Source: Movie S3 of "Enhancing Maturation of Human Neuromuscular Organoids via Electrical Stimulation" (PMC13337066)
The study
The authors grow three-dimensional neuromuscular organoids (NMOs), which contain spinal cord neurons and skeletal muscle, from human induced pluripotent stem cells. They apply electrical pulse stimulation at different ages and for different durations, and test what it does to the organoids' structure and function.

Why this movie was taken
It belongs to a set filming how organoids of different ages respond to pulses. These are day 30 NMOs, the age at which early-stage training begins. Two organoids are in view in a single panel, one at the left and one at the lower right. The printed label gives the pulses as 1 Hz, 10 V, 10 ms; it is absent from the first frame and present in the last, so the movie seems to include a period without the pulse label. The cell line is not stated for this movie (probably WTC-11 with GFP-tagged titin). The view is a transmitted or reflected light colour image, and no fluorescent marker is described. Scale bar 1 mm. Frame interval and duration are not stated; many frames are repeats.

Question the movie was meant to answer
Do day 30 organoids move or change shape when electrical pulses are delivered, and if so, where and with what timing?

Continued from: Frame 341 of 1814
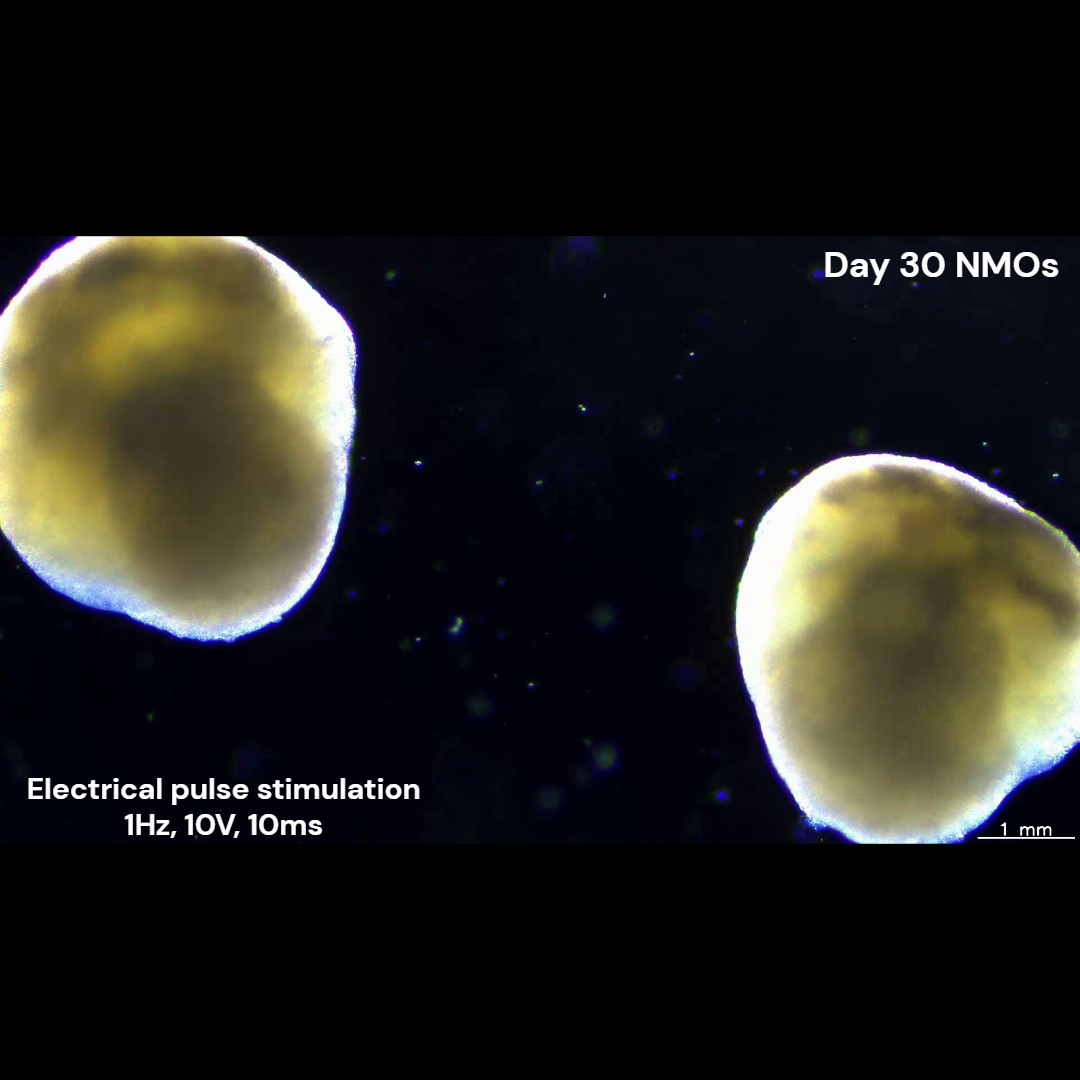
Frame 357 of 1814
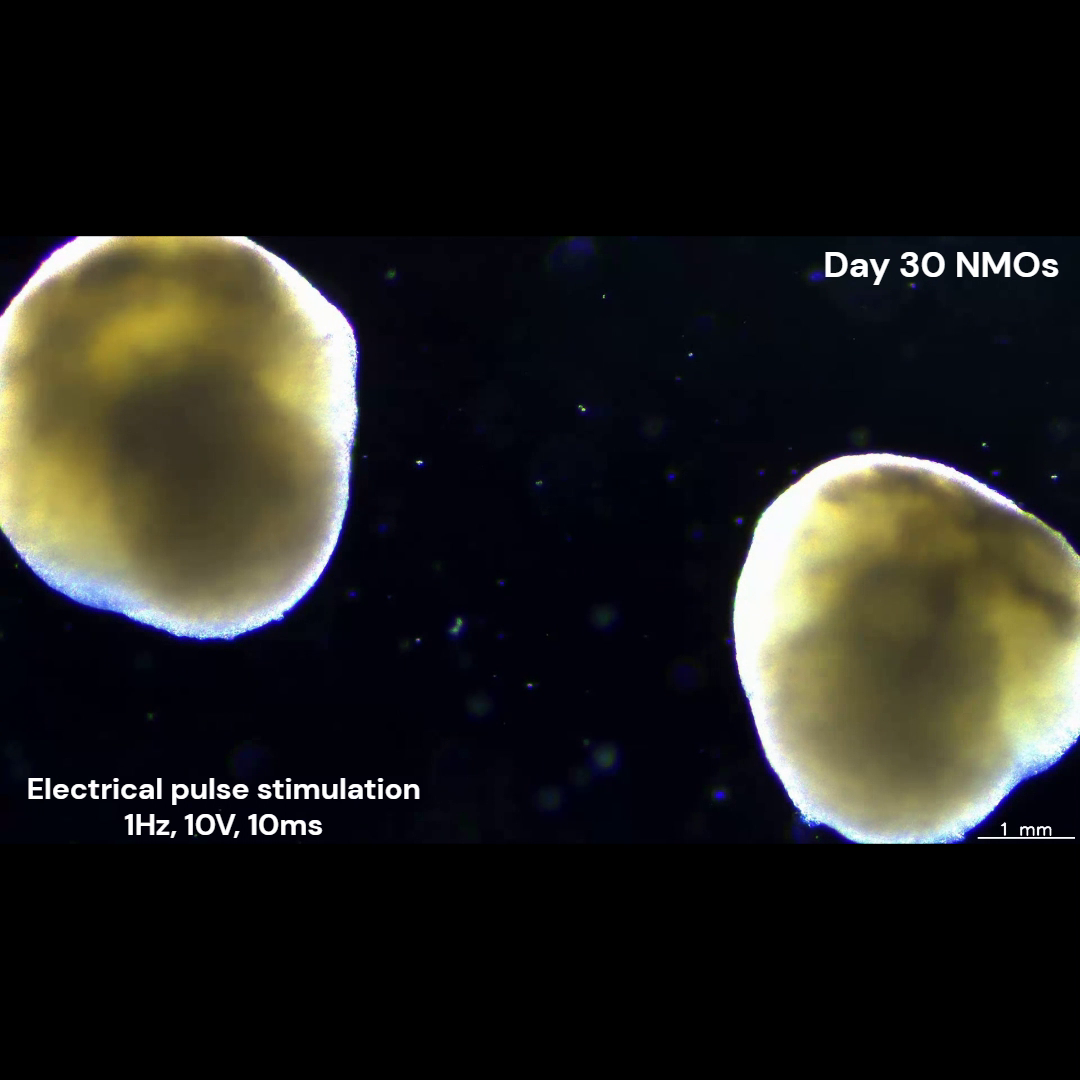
Both organoids have begun to relax, which makes a muscle twitch a stronger explanation for the earlier movement. After holding near its peak, the second organoid's inner flank comes back toward its neighbour by about 45 µm, mostly in the second half of the interval. The left organoid's inner border returns by almost 30 µm while its lower pole retracts by about 20 µm, so both parts of its earlier deformation reverse together.

Underneath, SERCA pumps are probably returning calcium to the sarcoplasmic reticulum, crossbridges are detaching, and stretched matrix and non-muscle cells are pulling the tissue back. One-way drift would not explain this reversal. Particles beside each organoid follow its border by only about 10 µm, so tissue recoil probably moves the fluid.

Recovery is slower than shortening and only about 40% complete in both organoids, which would fit slow calcium removal or viscous tissue. If the next pulse arrives before it finishes, twitches could partly add. Repetition is still needed to tie the movement to 1 Hz.

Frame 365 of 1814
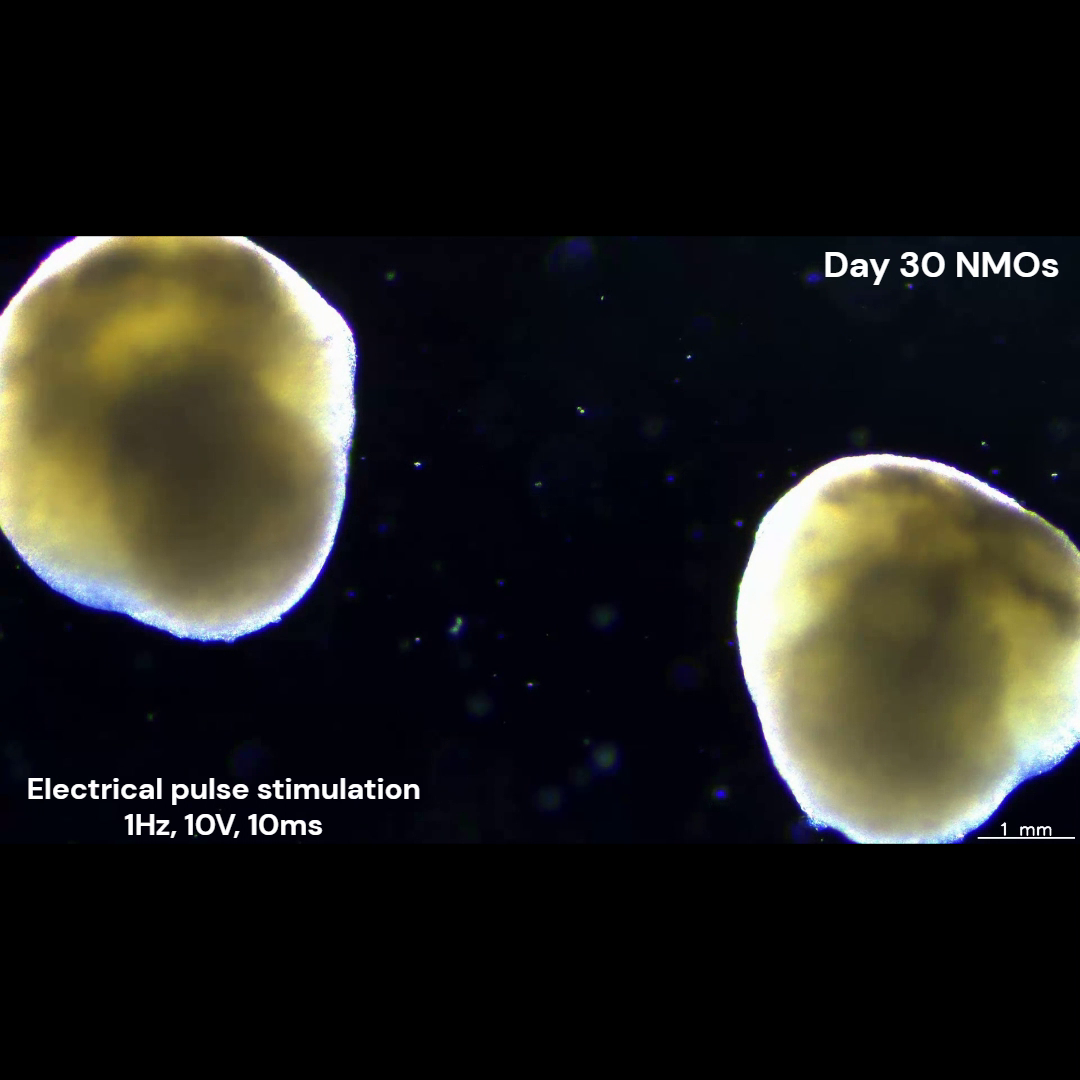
Both organoids have begun a second movement before fully relaxing from the first, which makes pulse-driven muscle twitching the leading explanation. The second organoid's inner flank moves away again by about 55 µm, and its dense band goes with it, so this organoid again shifts largely as a body. The left organoid's inner border retreats by about 35 µm and its lower pole pushes outward by about 20 µm, repeating its earlier change of shape. The same regions moving the same way suggests the same myotubes being recruited. Both already pass their first peak slightly.

The two onsets lie roughly 30 frames apart, which would match 1 Hz if playback is about 30 frames per second, though the rate is not stated. Underneath, a new depolarisation is probably releasing calcium again while some remains from the first twitch, or while viscous tissue is still recoiling, so the new twitch adds to an incompletely relaxed state.

Some particles near the left organoid move with its border, but the two organoids' facing borders again move apart, so one uniform flow or camera shift fits poorly. Excitation through nerve or muscle membrane remains unresolved.

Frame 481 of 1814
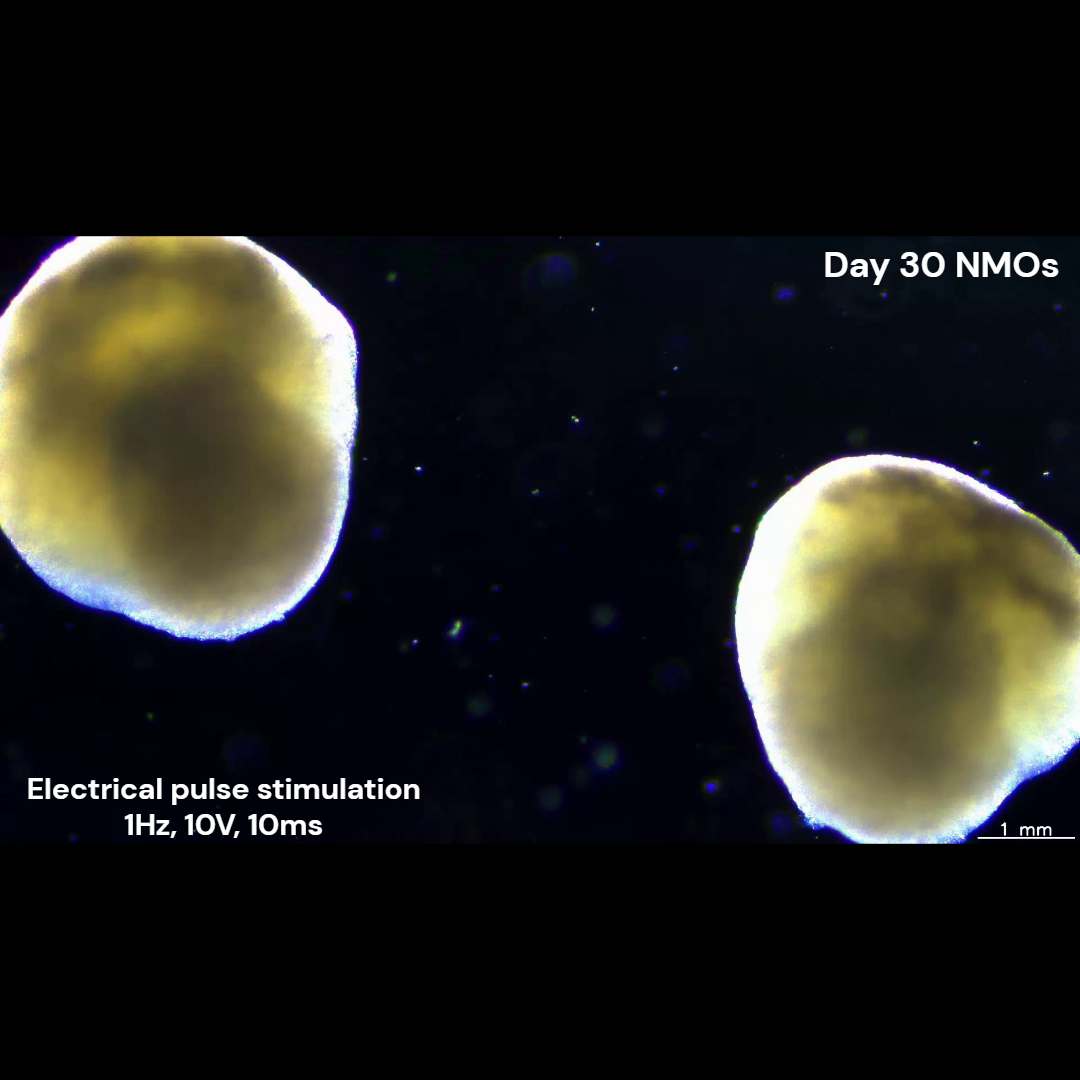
Both organoids twitch repeatedly, about once every 30 frames, so the movement is now clearly rhythmic and matches 1 Hz pacing if playback is near 30 frames per second. Peaks fall near frames 369, 401, 429 and 461–465. The second organoid's inner flank reaches about 140 µm from rest near frame 401 and swings back by about 50 µm between pulses. The left organoid's inner flank reaches about 80 µm and swings by about 30 µm, with its lower pole pushing out each time.

The first three peaks climb slightly because each pulse arrives before relaxation is complete. Slow calcium re-uptake in immature myotubes, or viscous recoil, would produce this partial addition. The last twitch of the interval is clearly smaller in the second organoid, and both tissues then sink back toward rest. Less calcium released per pulse, less excitable membrane, or depressed transmission if nerve is involved, could each explain that decline.

Nearby particles swing with the adjacent borders but by smaller amounts, so the tissue is probably driving the fluid. The rhythm strengthens muscle contraction over a single disturbance at onset; the route of excitation remains open.

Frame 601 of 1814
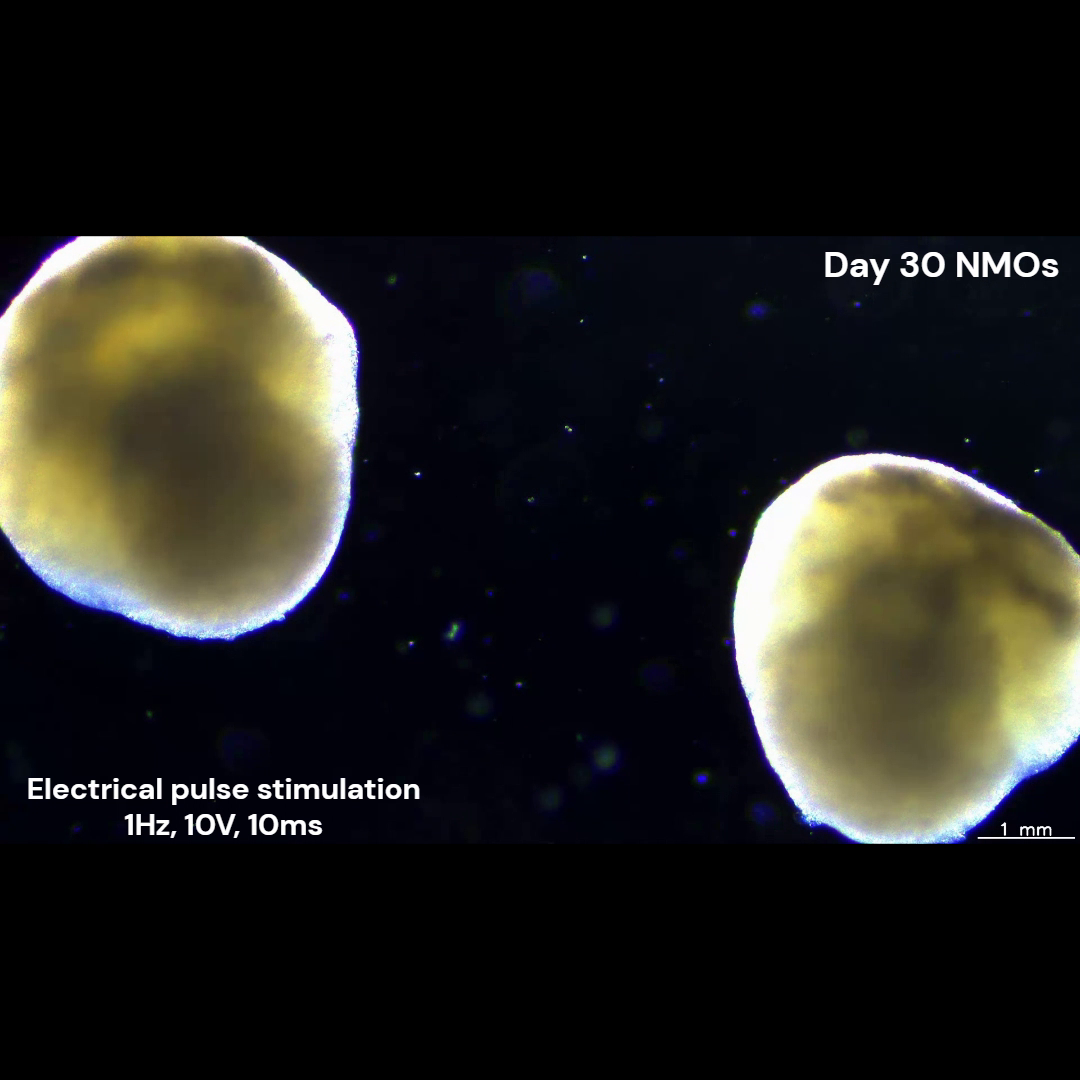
The two organoids now behave differently: the left one keeps twitching with the pulses while the second has nearly stopped. The left organoid's inner flank retreats and returns four times, about every 30 frames, by about 15 µm each time, roughly half its earlier swing. It moves along its whole inner side while the rest of the tissue is steady, which fits local fibres shortening and not camera movement. The second organoid shows no twitch above a few micrometres and eases back by about 30 µm, ending some 60 µm from its resting position.

Pulse delivery therefore continues to excite at least one tissue, and the loss in the second organoid is probably its own. Its fibres may release less calcium, its membranes may be less excitable, transmission may be depressed if nerve is involved, or its muscle may lie where the border hardly shows it. In both, the slow return continues underneath the twitches, as residual tone or viscous tissue relaxes. The lack of growing shortening argues against a calcium-overload contracture.

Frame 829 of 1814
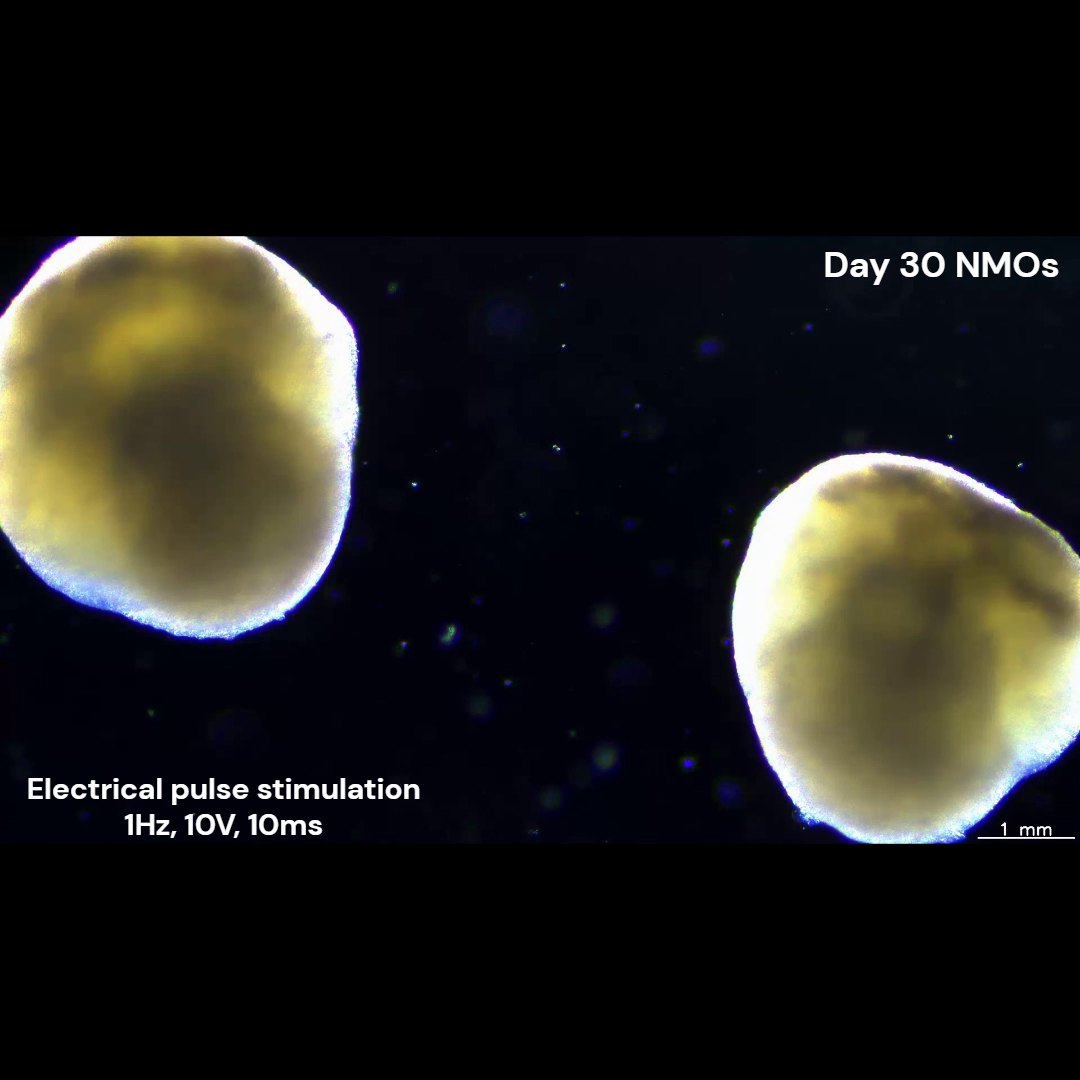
The left organoid still answers each pulse with a small twitch, while the second shows no resolvable one. The left organoid's inner flank moves in and out eight times, at the same spacing of about 30 frames, by about 10 µm, and its lower pole pushes out slightly as the flank retreats. That is the same pattern as the first twitches at about one seventh of the first displacement. It is too small to notice by eye at scattered moments, but it repeats regularly and was absent before the pulses.

The response therefore declines in size without being lost. Reduced calcium release per pulse, partial inactivation of membrane excitability, or depressed transmission if nerves are involved, could shrink it. A single mechanical disturbance at stimulation onset cannot explain twitches that keep pace with the pulses.

The second organoid eases back by only about 10 µm more and any twitch stays within a few micrometres, so fewer of its fibres are probably still responding or able to move its border. The tissue shows no swelling, break-up or sustained shortening, which gives no hint of gross pulse damage.

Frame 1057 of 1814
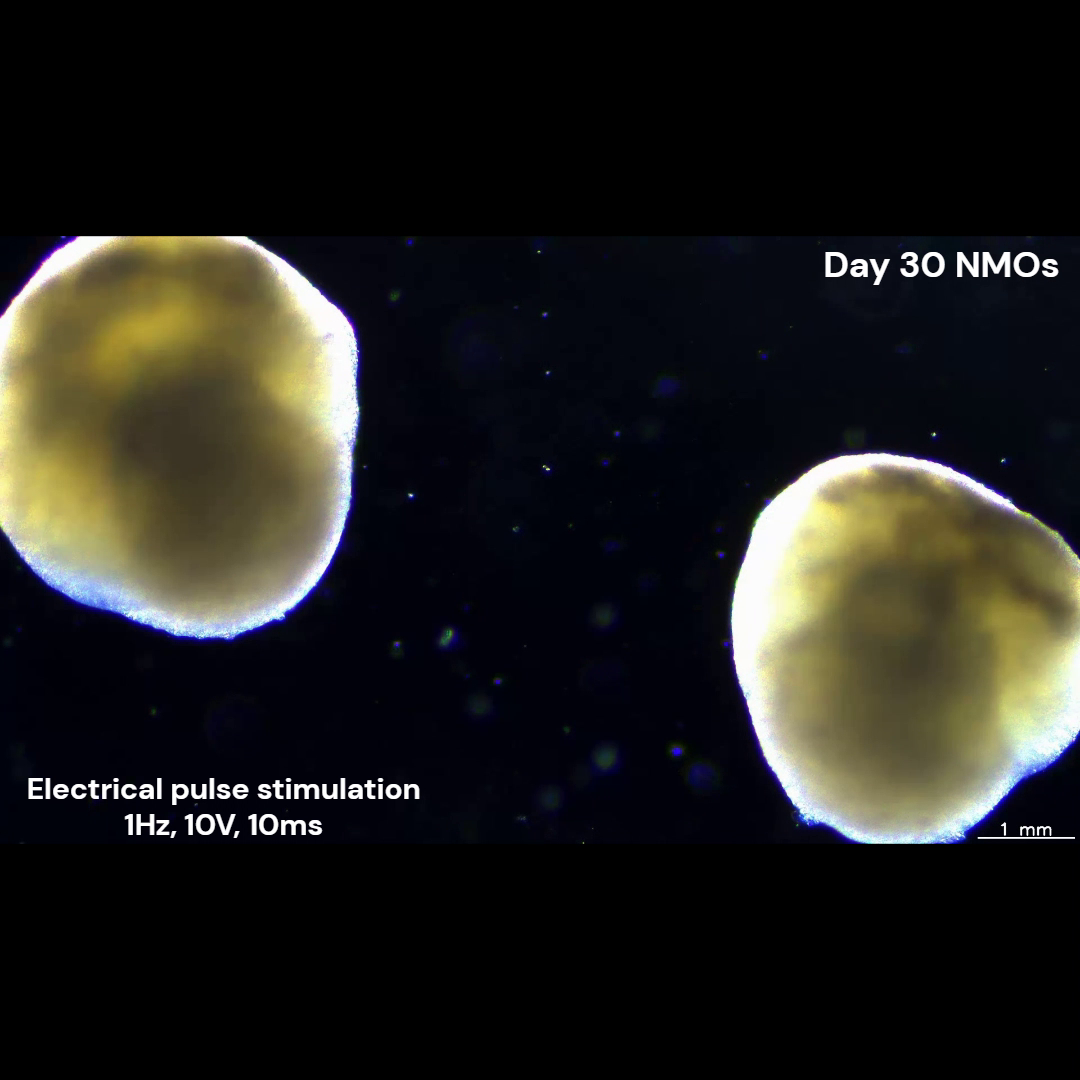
The left organoid keeps twitching in time with the pulses, now at a low, nearly steady size. Its inner flank retreats about 5 µm eight times at the same spacing, with the lower pole pushing out by a few micrometres, so a small set of fibres still shortens. The second organoid stays without a resolvable twitch and eases back by about 10 µm.

This continued small response fits muscle better than a lasting mechanical disturbance. Cultured mouse myotubes also keep twitching at 1 Hz for hours (PMC3534077), so pacing itself need not exhaust the contractile machinery. The larger early twitches may have drawn on calcium stores or on fibres that dropped out, leaving a smaller population with enough sarcomeres to follow each pulse. At this age, too few aligned, sarcomere-bearing fibres probably exist to move millimetres of tissue strongly; in the second organoid, single cells could still be depolarising or cycling calcium unseen.

Particles keep drifting past both organoids, and neither shows contracture, swelling or break-up.

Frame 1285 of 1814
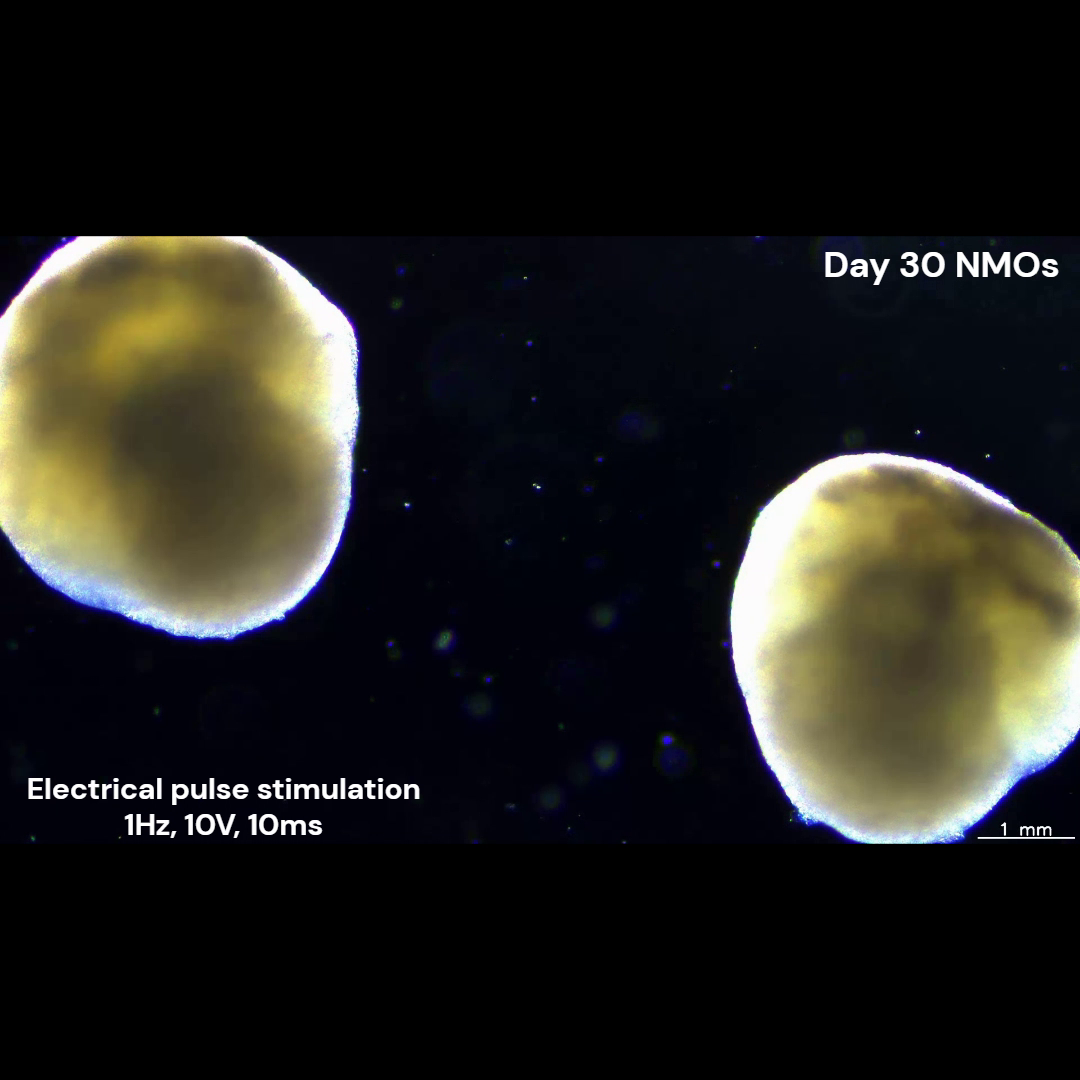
The left organoid continues to follow the pulses with twitches of about 6 µm, eight in this stretch, so its response has settled and is no longer fading. The inner flank still retreats as the lower pole pushes out, which is the pattern of its first contraction in miniature. The second organoid remains without a resolvable twitch and keeps creeping back toward rest by a few micrometres.

A stable small response suggests that calcium release and re-uptake are now in balance at one pulse per second in the fibres that still respond. The second organoid's quiet does not mean the pulses have no effect there. Depolarisation could still admit calcium into neurons and immature muscle cells, and in other systems such activity can promote sarcomere assembly and synapse maturation. If training works at this age, it could begin through such signalling as well as through the small contractions seen in the left organoid, but this movie cannot test that.

